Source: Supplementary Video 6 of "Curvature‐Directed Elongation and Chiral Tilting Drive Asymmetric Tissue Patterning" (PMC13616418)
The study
The authors grow cell monolayers on fibronectin-coated PDMS in which semi-cylindrical surfaces (convex or concave, radius about 150 µm) alternate with flat strips about 300 µm wide. They ask how surface curvature and cells' intrinsic left-right handedness (chirality) relate to cell orientation and movement.

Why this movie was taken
It follows cells on a flat strip neighbouring concave surfaces (called "Flat-concave"), rather than on the curved surface itself. The cells are C2C12 mouse myoblasts, with no drug treatment mentioned, seeded at about 80,000 cells/cm² in the standard protocol. Imaging is phase contrast, with no fluorescent marker; single panel. One image every 12 min for 24 h, starting 3 h after seeding; the printed clock runs from 3 h to 27 h. Scale bar 100 µm. In the paper's analysis the cylinder's long axis is vertical and counts as 0°, with clockwise deviation positive; this movie is presumably shown the same way up.

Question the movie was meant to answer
How are cells on the flat strip oriented, does this change over time or differ between the strip's centre and edges, and is there any left-right bias?

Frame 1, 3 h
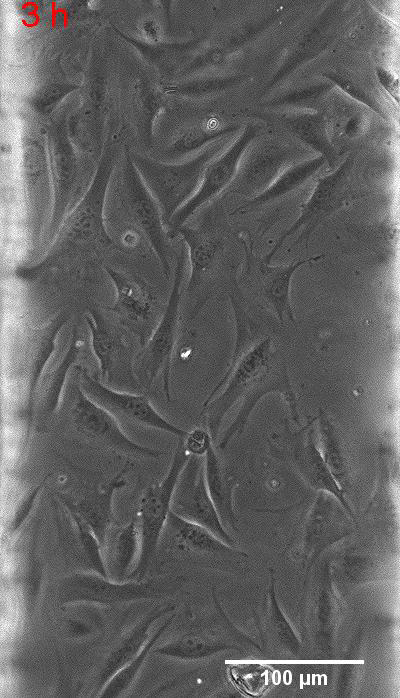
C2C12 myoblasts are migratory, proliferating muscle precursors. Integrins grip the fibronectin coating while actomyosin stress fibres pull each cell into a spindle, so the cell's long axis broadly reports its cytoskeletal polarity. At low density each cell largely steers itself. As spindles crowd, collisions and steric packing are known to align neighbours into nematic-like domains, and boundaries can bias the direction those domains take. Cell chirality, generally attributed to the handedness of actin organisation, could add a consistent tilt. This flat strip tests whether concave neighbours and handedness shape order where the cells' own substrate has no curvature.

At 3 h the myoblasts have already attached and spread, many into spindles or triangles with tapered protrusions, but they do not yet form a packed layer: open substrate remains, notably toward the right border. Alignment is only local. A group in the upper centre tilts clockwise of the cylinder axis, others lower down tilt counterclockwise, and some near the top and bottom lie almost across it. Several cells by the left border run closer to the axis, a possible early edge cue, though glare at the borders hides cells there. One rounded cell near the middle may be entering division or poorly attached. No strip-wide left-right bias is evident by eye.

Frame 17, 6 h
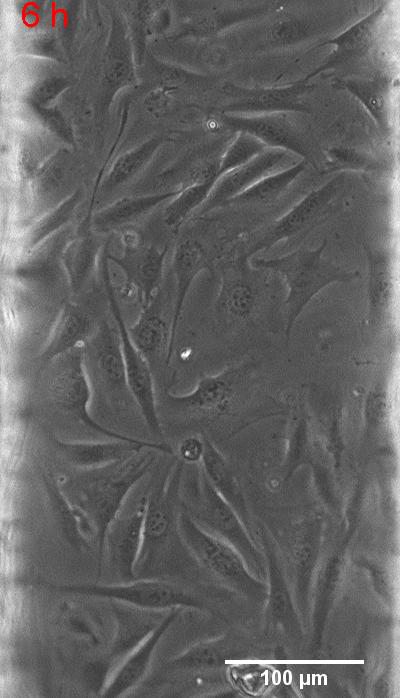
The myoblasts are dividing repeatedly while they migrate and spread, filling gaps and starting to sort into locally parallel groups. Several, near the left border, in the upper centre, at lower right and near the bottom, retract, round up and appear as doublets before flattening again. In the upper-centre group, one cell rounds and splits roughly along its former long axis. By 6 h the site holds slender cells lying with their neighbours, tilted clockwise. Retained adhesion sites and contact with neighbours probably help daughters recover that direction.

Lower-centre cells instead run parallel with a counterclockwise tilt, some at lower right lie closer to the axis, and one near the bottom still lies almost across it. Order is therefore local, as expected if contact guidance acts before any strip-wide cue, with no clear edge alignment or left-right bias.

The round central cell stayed round for three hours without dividing, so poor attachment or death now seems likelier than mitosis.

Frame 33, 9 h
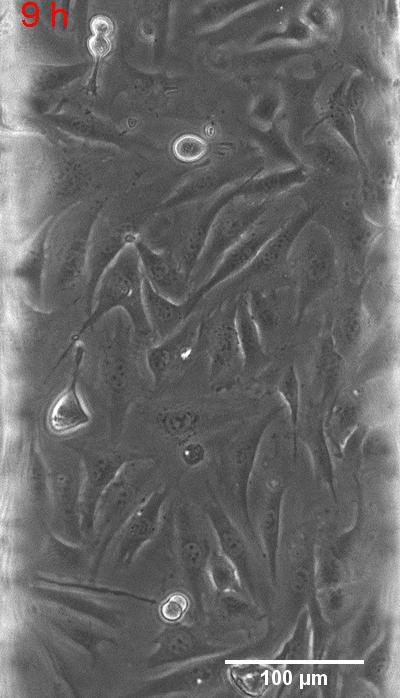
The myoblasts are changing from loosely spaced spindles into a nearly continuous layer, adding cells by division and streaming along one another. In the upper-centre group, blunt leading edges push down the strip, away from the top, while the cell bodies lengthen in parallel. The group keeps its clockwise tilt but steepens somewhat toward the axis. Beside it, the star-shaped cell loses its lateral arms and swings closer to the axis, as expected if crowding favours a bipolar shape.

Divisions continue throughout the strip. Just below the group, a doublet flattens into slender, near-axial cells, probably its daughters. Other cells are still rounded at 9 h, one with retraction fibres where its attached body had been, so mitosis both breaks local order and allows it to re-form.

More cells now lie near the axis along the right border and at lower centre, but opposing tilts and a few transverse cells remain. By eye, any axial trend is partial, with no strip-wide handed bias. The round central cell still has not divided.

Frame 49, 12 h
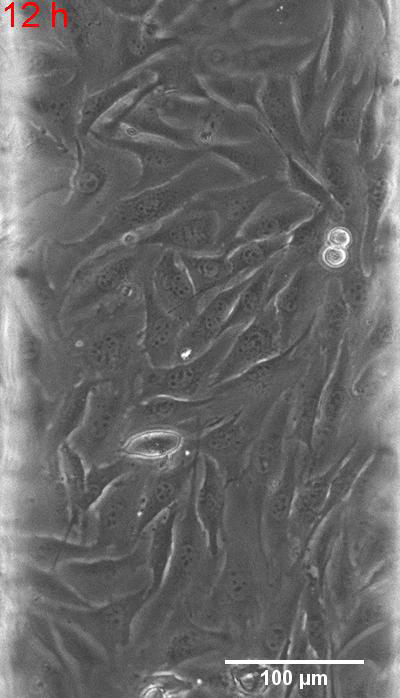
The myoblasts have closed into a nearly continuous layer, so steric contact now probably dominates alignment, and distinct domains meet. The upper-centre group remains tilted clockwise, but several cells lie farther from the axis than at 9 h, so the earlier steepening did not last. At their upper right, counterclockwise-tilted spindles converge on the group's tips beside near-axial cells at the right border. Such orientation mismatches can persist as defects in nematic layers.

Division pauses as the layer closes: cells rounded at 9 h have respread within about an hour and a half, and almost none round again until about 12 h. Near the convergence, a near-axial spindle then rounds and splits, its daughters stacked roughly along its former length. A transverse cell at mid-strip has retracted and become phase-bright, probably entering mitosis. The round central cell, squeezed out of shape beside it and still undivided, may be dying or only loosely attached.

Along the right side, cells now share a direction about 14° clockwise of the axis, whereas left-side cells share none and those at lower left lie nearly across it, so edge alignment is uneven. Clockwise orientations outnumber counterclockwise ones about three to one over the strip, up from about 1.5 to one at 3 h. That is a possible handed bias, but one field cannot show its cause.

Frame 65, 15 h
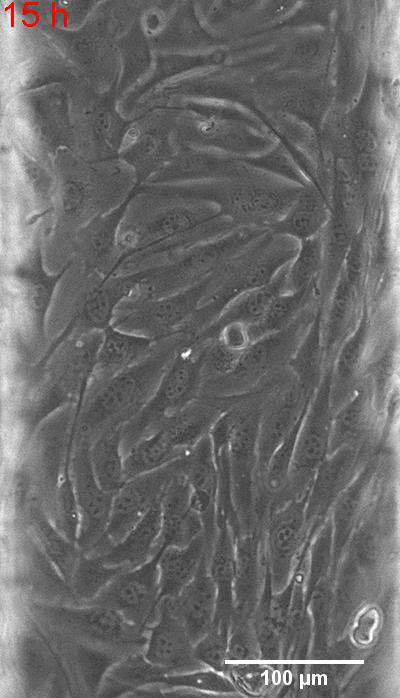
The myoblasts are now packed into a continuous layer, and orientation is sorting by position across the strip. Along the right side they form a narrow band of slender cells, strongly ordered at about 12° clockwise of the axis. The doublet there flattened within about an hour and its site was absorbed into this band. Near-axial order also extends into the lower centre, where thin spindles now lie side by side. The edge cue is probably spreading through steric contact, although local crowding could do the same.

Interior cells stay oblique. The upper-centre group keeps its clockwise tilt, with some cells almost transverse, and its convergence with the counterclockwise spindles persists against the right-side band. Clockwise-tilted cells also replace several transverse ones at lower left. Clockwise orientations now outnumber counterclockwise ones about five to one in the interior, while the left side shows no preference: a possible handed bias, but in one field.

The transverse mid-strip cell did divide, roughly along its length, and respread. Another cell right of centre rounded and within about 40 minutes became a smaller sphere beside a flattening sister, so it probably divided; the second daughter stayed round for over an hour and is only now flattening. A new doublet sits at lower right. The dark round central cell has regained its shape and shifted down the strip, so loose attachment now seems likelier than death.

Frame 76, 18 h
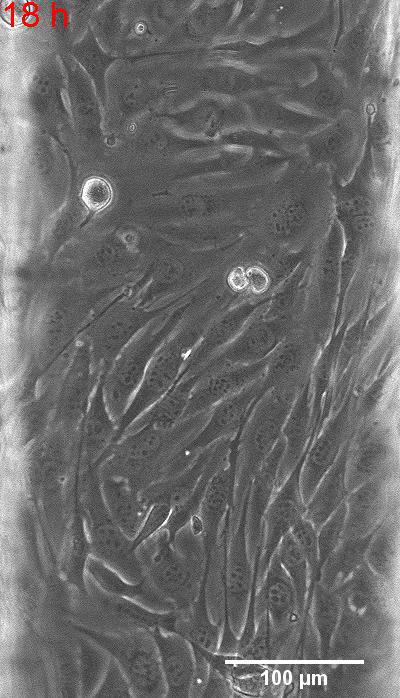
The myoblast layer is smoothing its mismatched domains into a gradual turn along the strip. Near the top, the counterclockwise spindles that arched into the convergence have been replaced by almost transverse cells. Below them the tilt is clockwise, and it steepens toward near-axial at lower centre. Mid-strip cells have become slimmer and steeper since 15 h, probably as contact guidance and steric packing make sharp orientation mismatches unfavourable.

Division still feeds this remodelling. A slender, clockwise-tilted cell at lower left rounded and split roughly along its former length, and its daughters flattened and separated in under an hour. The new doublet right of centre instead lies almost transversely, about 45° off its mother's clockwise axis and its oblique neighbours, so division does not always preserve local direction. A cell near the upper left has rounded, probably entering mitosis.

Many right-side cells now lean about 15° clockwise rather than strictly axial, strengthening the possible handed bias. Transverse cells at the top, counterclockwise ones at lower left and a left side without preference show it is not strip-wide.

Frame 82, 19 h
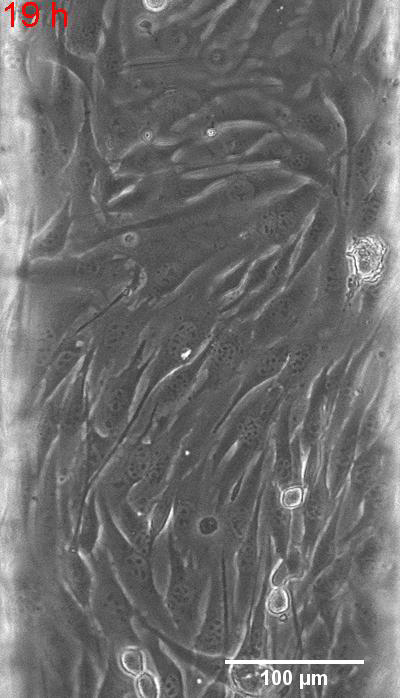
The myoblast layer is keeping its local directions through a burst of rounding and division. Right of centre, the misaligned doublet swings back clockwise within about 12 minutes, then flattens one daughter at a time, and its site now holds slender, clockwise-tilted cells like their neighbours. That off-axis division therefore left no lasting mismatch, probably because contact and steric packing steer respreading.

At lower right, a near-axial cell rounds and cleaves within about 40 minutes, its daughters stacked along the axis. A cell just above it also divides close to the axis, its upper daughter respreading first. A lower-left cell makes a doublet with the counterclockwise tilt common there. The upper-left rounded cell divides close to the axis rather than along its oblique tail, and its daughters flatten one after the other by 19 h.

At the right border, a cell abruptly becomes phase-bright, ragged and granular without forming daughters, suggesting blebbing death or detachment rather than mitosis.

The turn from nearly transverse at the top, through clockwise mid-strip, to near-axial below persists, so the possible handed bias is neither stronger nor strip-wide.

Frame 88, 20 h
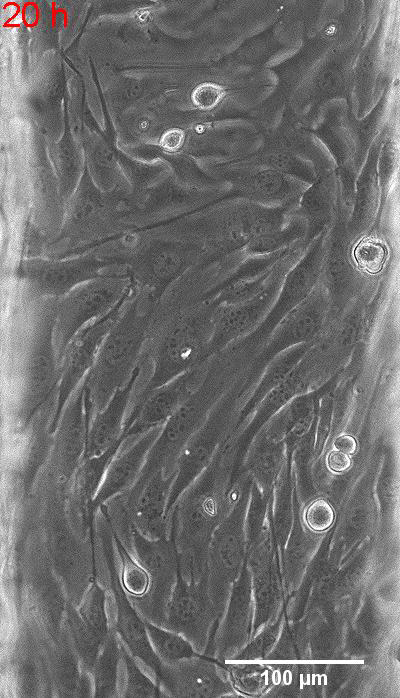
The myoblast layer is holding its turning pattern while division continues in almost every orientation domain. Among the nearly transverse cells near the top, one rounds and cleaves within about 12 minutes of its rounding being visible, and its daughters sit side by side along the local direction. One has already flattened while the other stays round. On the right side, a cell rounds and splits near the cylinder axis in a similarly short time. These divisions fit the idea that spindles often follow the mother's former long axis, probably through retained adhesions and neighbour contact.

Earlier doublets at lower left and lower right respread within about half an hour into slender cells like those around them. Three more cells have rounded, one trailing a counterclockwise-tilted tail, probably before mitosis.

The ragged right-border cell becomes smooth and compact but forms no daughters, so death or detachment still seems likelier. Clockwise tilt persists mid-strip, with transverse cells above and counterclockwise ones at lower left, so handedness remains unresolved.

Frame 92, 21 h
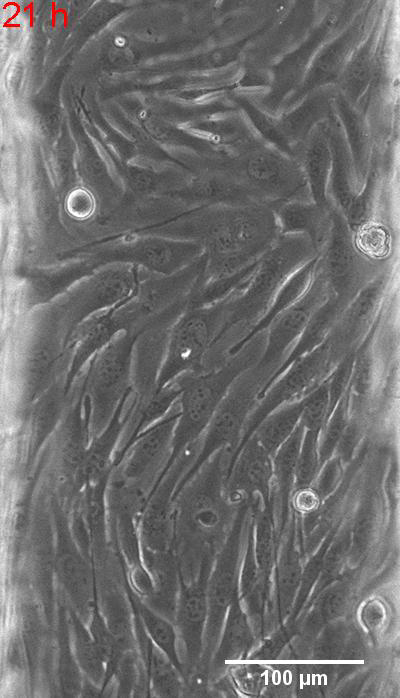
The myoblasts are finishing the divisions that began at 20 h, and most daughters re-enter the local pattern quickly. Near the top, the remaining rounded mother cleaves along the nearly transverse local direction within about 12 minutes, and by 21 h its daughters are slender and transverse. The tailed lower-left cell also divides roughly along its tail, and its upper daughter elongates up that track first. Retained adhesions probably guide both the spindle and the respreading.

The lower-right cell is an exception: it cleaves with a counterclockwise tilt among near-axial to clockwise neighbours. One daughter has flattened while the other stays round, so whether packing corrects this mismatch is still open. The axial doublet above it has flattened into its surroundings.

Two more cells, at upper left and by the lower right border, have rounded, probably before mitosis. The right-border cell is lobed and granular again, still without daughters, consistent with dying.

Mid-strip cells keep their clockwise tilt and the transverse top persists, so division turnover has not erased the domains or resolved handedness.

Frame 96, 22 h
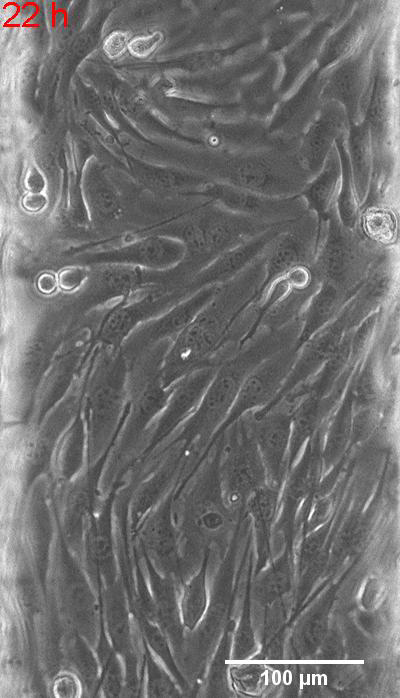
The myoblasts pass through another cluster of divisions, and daughters mostly inherit the mother's direction even where neighbouring domains disagree. At the upper left, the rounded cell cleaves near the cylinder axis, in line with its long tail, and its daughters become slender axial cells within about 40 minutes. Beside it at the border, another tailed cell also splits axially, yet just below, a cell rounds and divides almost transversely along its own tail. Local cell geometry therefore probably sets division direction here more than a uniform edge cue.

Right of centre, a clockwise-tilted spindle rounds and divides more transversely, but one daughter re-extends down the mother's old track, suggesting that retained adhesions can correct the division angle. The round daughter left from the lower-right mismatch flattens, apparently toward its clockwise neighbours.

The top domain now fans from the upper-left edge, through counterclockwise to transverse, while mid-strip cells stay clockwise. Any handed bias remains regional.

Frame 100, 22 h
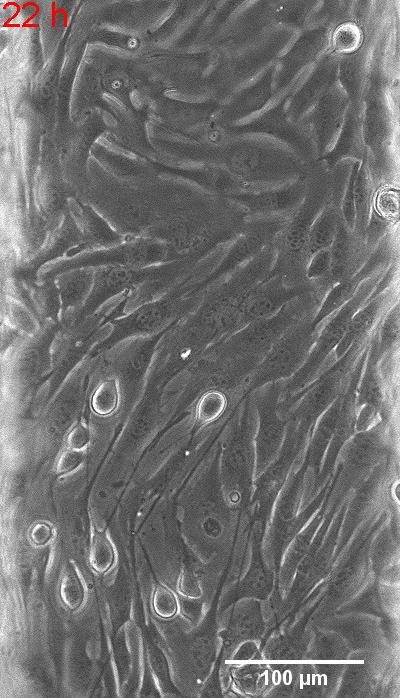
The myoblasts are still cycling despite confluence, so contact has not yet stopped proliferation, and mitosis is now concentrated at lower left. There, two spindles near the border and one at lower centre round up and cleave near the axis within about 12 minutes, in line with their former bodies. The upper-left pair and lower-centre daughters are already flattening, while one daughter of the border pair stays round.

Several more cells round, including one at mid-strip, one at upper right and others among the dividing lower-left cells. Most keep thin tails along their previous direction, probably retained adhesions that could orient the spindle and guide respreading.

The earlier doublets, including the angled one right of centre, have flattened into their neighbourhoods, further evidence that packing absorbs misdirected divisions. The domains persist: nearly transverse at the top, clockwise mid-strip, steeper below. These axial divisions probably maintain local order rather than create a strip-wide handed bias. The right-border cell remains compact and undivided.

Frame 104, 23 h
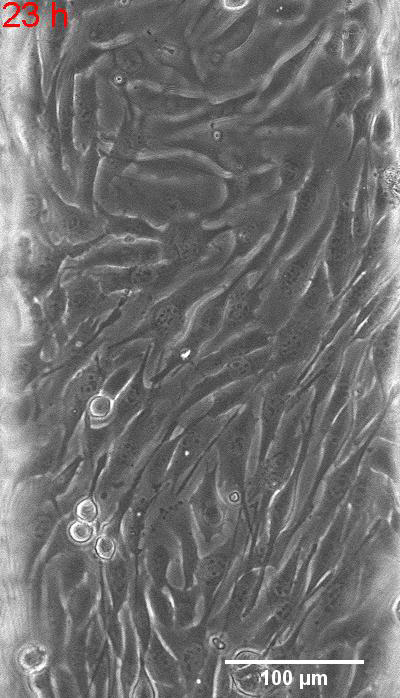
The myoblasts complete this cluster of divisions, and most daughters rejoin the local alignment within about half an hour. The mid-strip cell cleaves along its clockwise-tilted tails, and its daughters flatten along the same track 12 minutes later. The upper-right cell also divides obliquely and respreads, while a tailed cell at the upper right border and one at lower centre divide near the axis.

At left of mid-strip, a pair separates almost axially, then swings clockwise, and the upper daughter elongates in that direction while the lower stays round. Orientation can thus be corrected after cleavage, probably through retained adhesions and neighbour contact. Three round cells at lower left come from two divisions: one daughter of the first remains beside a fresh near-axial pair.

The right-border cell turns granular again, still without daughters, consistent with death or detachment. Long clockwise cells now occupy much of the mid-strip and right side, and clockwise orientations outnumber counterclockwise ones more than five to one over the strip. Transverse cells at upper centre and near-axial ones at the left edge are the main exceptions, so the clockwise lean is broad but its cause is unresolved.

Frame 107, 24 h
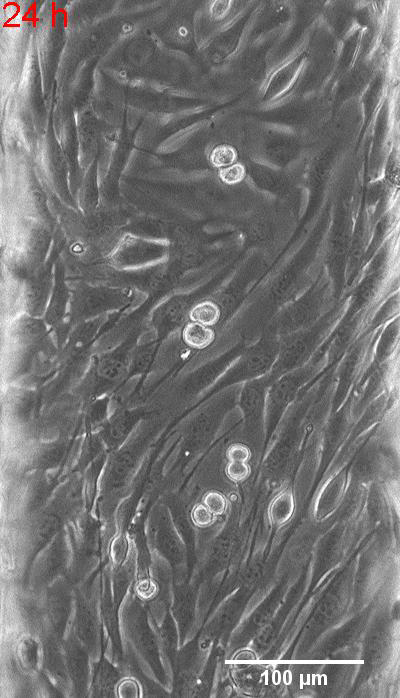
The myoblasts start a fresh cluster of divisions along the strip's interior while the lower-left daughters are still flattening. Four cells round up over 12 to 24 minutes and reach cleavage together at 24 h, their alignment with neighbours varying. A mid-strip spindle and a tailed lower-centre cell divide roughly along their former bodies, clockwise and near-axial respectively. Beside the latter, a near-axial oval becomes fully round and then cleaves clockwise, so spindle orientation probably shifted once tail attachments were lost. In the nearly transverse upper-centre domain, a cell divides steeply with a counterclockwise tilt, a fresh mismatch.

At lower left, a rounded cell splits near-axially within 12 minutes; its upper daughter soon stretches up the axis while the lower stays round. Spindle-shaped cells retracting at right and upper right keep their clockwise tilt, probably before mitosis. The regional domains persist within a strip that leans clockwise overall.

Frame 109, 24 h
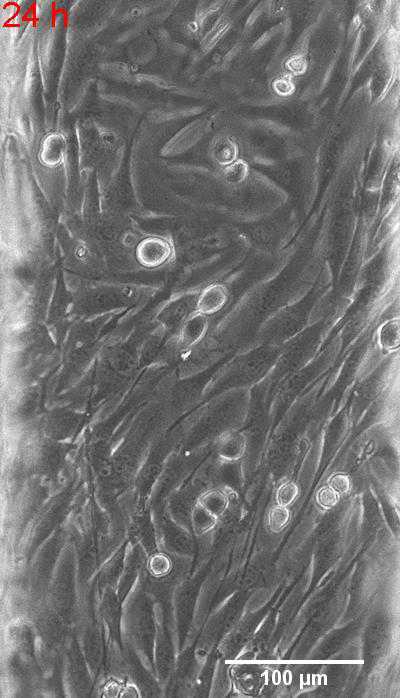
The myoblasts carry this round of division into the upper strip and right side, mostly dividing along their former bodies. An upper-right spindle and two lower-right cells round within about 12 minutes and cleave by the next image: two divide clockwise, the other closer to the axis. Thin, partly beaded tails along the old tracks suggest that retained adhesions help orient the spindle. At the upper-left border, a cell with an axial tail rounds and begins to indent along its side, probably starting an axial cleavage. A transverse cell below releases its ends unevenly and becomes fully round, still undivided. The exception is at the bottom edge, where a cell divides obliquely to near-transversely among steeper neighbours.

Earlier daughters differ in pace. The mid-strip pair separates, elongates and turns further clockwise toward its neighbours, whereas the flattening upper-centre pair keeps its counterclockwise mismatch. Packing therefore has not yet corrected every division. Clockwise orientations still outnumber counterclockwise ones more than five to one, with the right side the most uniform, about 24° clockwise of the axis.

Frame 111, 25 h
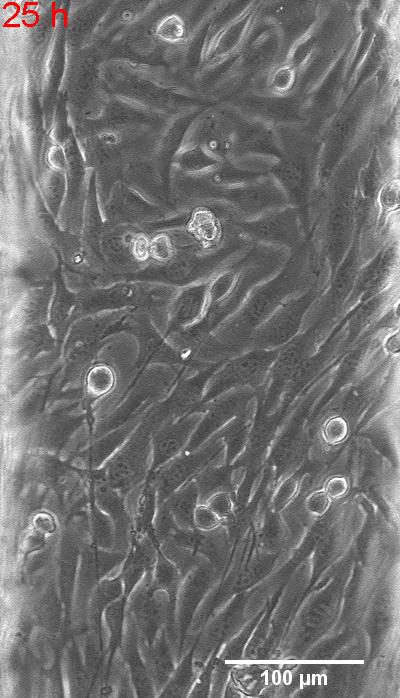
The myoblasts are completing the latest divisions while others round up, so turnover continues inside a largely stable orientation pattern. The rounded upper-left cell stays spherical for at least 12 minutes, then cleaves nearly transversely, matching its former body despite losing its spread shape. The indented border cell above it instead cleaves along the axis, and its lower daughter flattens downward. Opposite domains are thus each renewed along their own direction.

The upper-centre mismatch fades as its daughters flatten among transverse outlines, probably guided by neighbours. The mid-strip daughters become clockwise-tilted spindles, whereas the compact lower-centre pair leans further clockwise without spreading.

A clockwise spindle on the right rounds within about 12 minutes, and a cell left of mid-strip rounds above a long, beaded, near-axial tail, both probably entering mitosis. Beside the transverse pair, a ragged, granular body suddenly appears: probably a dying cell, either blebbing in place or drifting in detached. The overall clockwise lean persists around the transverse and axial exceptions.

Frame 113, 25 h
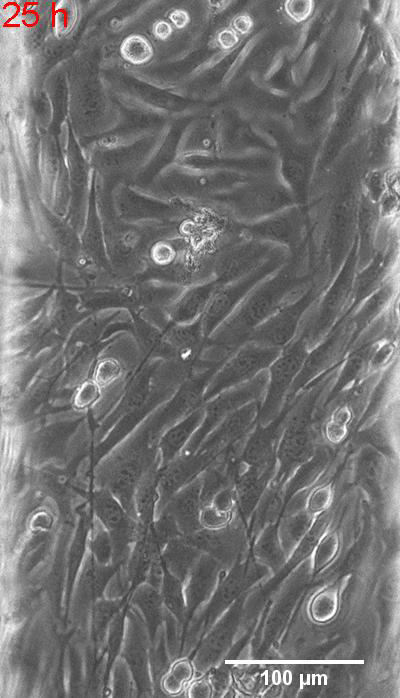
The myoblasts continue a dense round of division, and its axes increasingly match the clockwise tilt. Near the top edge, two cells cleave clockwise, parallel to the spindles beside them, and a large neighbour rounds up. Another cell rounds and cleaves obliquely clockwise at the bottom edge. On the right, the round cell divides closer to the axis, while a teardrop cell below it retracts along a clockwise tail, probably before mitosis.

Left of mid-strip, the mother with the near-axial tail cleaves clockwise of that tail, and the pair then turns slightly further toward its clockwise neighbours. Retained adhesions thus do not fully dictate the axis; local packing probably competes with them.

In the transverse pair, the inner daughter stretches out and flattens while its sister stays round. The adjacent ragged body breaks into lobes and sheds granular debris within about 24 minutes, which suggests death. Transverse cells persist at upper centre and axial ones at the left edge, inside a strip that otherwise leans clockwise.

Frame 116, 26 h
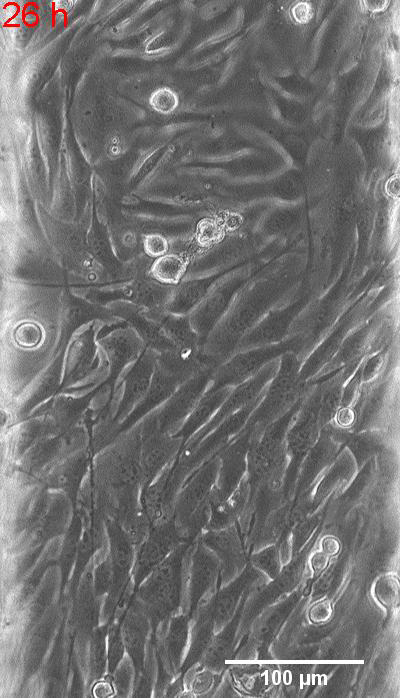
The myoblasts complete another set of divisions as more cells round, and most daughters again take up the local tilt. Near the top, the large rounded cell cleaves close to the axis within 12 minutes, yet its site holds an oblique, clockwise cell by 26 h. On the right, a spindle stays round for 12 to 24 minutes before cleaving clockwise; the teardrop below it divides sooner and leaves one daughter round. In the doublet above them, the upper daughter extends clockwise while its sister stays round, so the delay in respreading is probably set cell by cell.

Left of mid-strip, the daughters flatten against what is probably an older, broad neighbour, and the cells curve around one another rather than forming straight spindles, probably because opposing domains meet there. The ragged body in the upper interior gathers into a lobed, phase-bright remnant with debris beside it.

New cells round in the transverse domain, at both borders and beside the debris, probably before mitosis, though a dying or detaching cell is possible near the debris. The overall clockwise lean persists, with the same transverse and axial exceptions.

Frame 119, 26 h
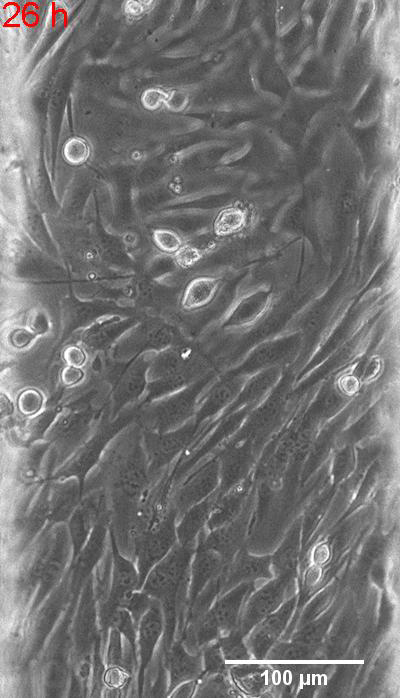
The myoblasts complete another cluster of divisions, and division axes still largely follow local domains. In the transverse upper domain, the round cell cleaves side by side along its neighbours' direction, and one daughter is already flattening. At the left border, a pair separates obliquely clockwise and starts to respread.

Left of mid-strip, one broad, curved cell rounds within 12 minutes and by 26 h has split almost axially. It is probably the older neighbour of the recent daughters, because a newborn cell would not divide again so soon. A cell just below it rounds too but has not cleaved.

Beside the debris, the larger rounded cell appears to divide. One product probably flattens, while the other looks granular, so death after division is possible. A teardrop cell in the axial upper-left group becomes round, and two mid-strip spindles shorten along their clockwise tilt, probably before mitosis. Transverse and axial exceptions persist inside the overall clockwise lean.

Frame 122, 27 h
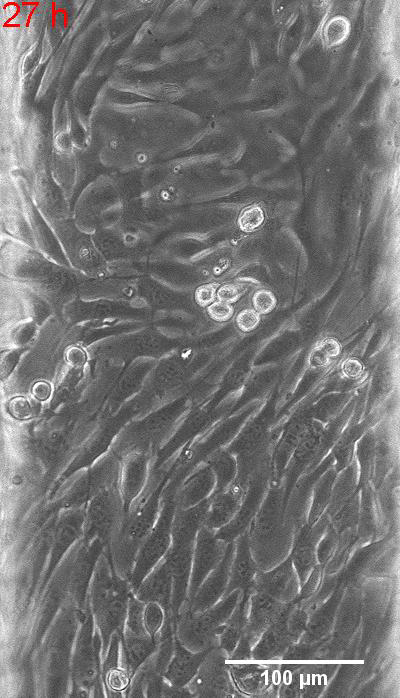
The myoblasts end the movie still dividing, with mid-strip mitoses mostly following the local clockwise tilt. The two shortening spindles cleave clockwise, the first within 12 minutes and the second within 24 minutes, and the second pair then swings closer to the axis. A neighbour rounds against the first pair and apparently cleaves near-axially, leaving a cluster of compact cells, while one earlier daughter probably stretches out above it. At the right, a spindle rounds on a clockwise tail but divides more obliquely than the tail.

Packing or retained tails still appear to correct mismatches: the upper-left cell divides transversely, yet its daughters begin tapering up the axis. The transverse pair becomes parallel, transverse spindles. Beside them, the granular body shrinks to debris, supporting death, while the larger ragged cell stays compact without dividing.

At 27 h, cells are largely transverse in the upper interior, clockwise mid-strip and steeper below, with near-axial cells at the upper-left edge. Over the strip, clockwise orientations outnumber counterclockwise ones about nine to one. The centre lies about 43° from the axis, and the sides are more ordered and closer to it, about 19° on the left and 24° on the right. The field therefore leans clockwise as a whole, but one strip cannot show that chirality is the cause.

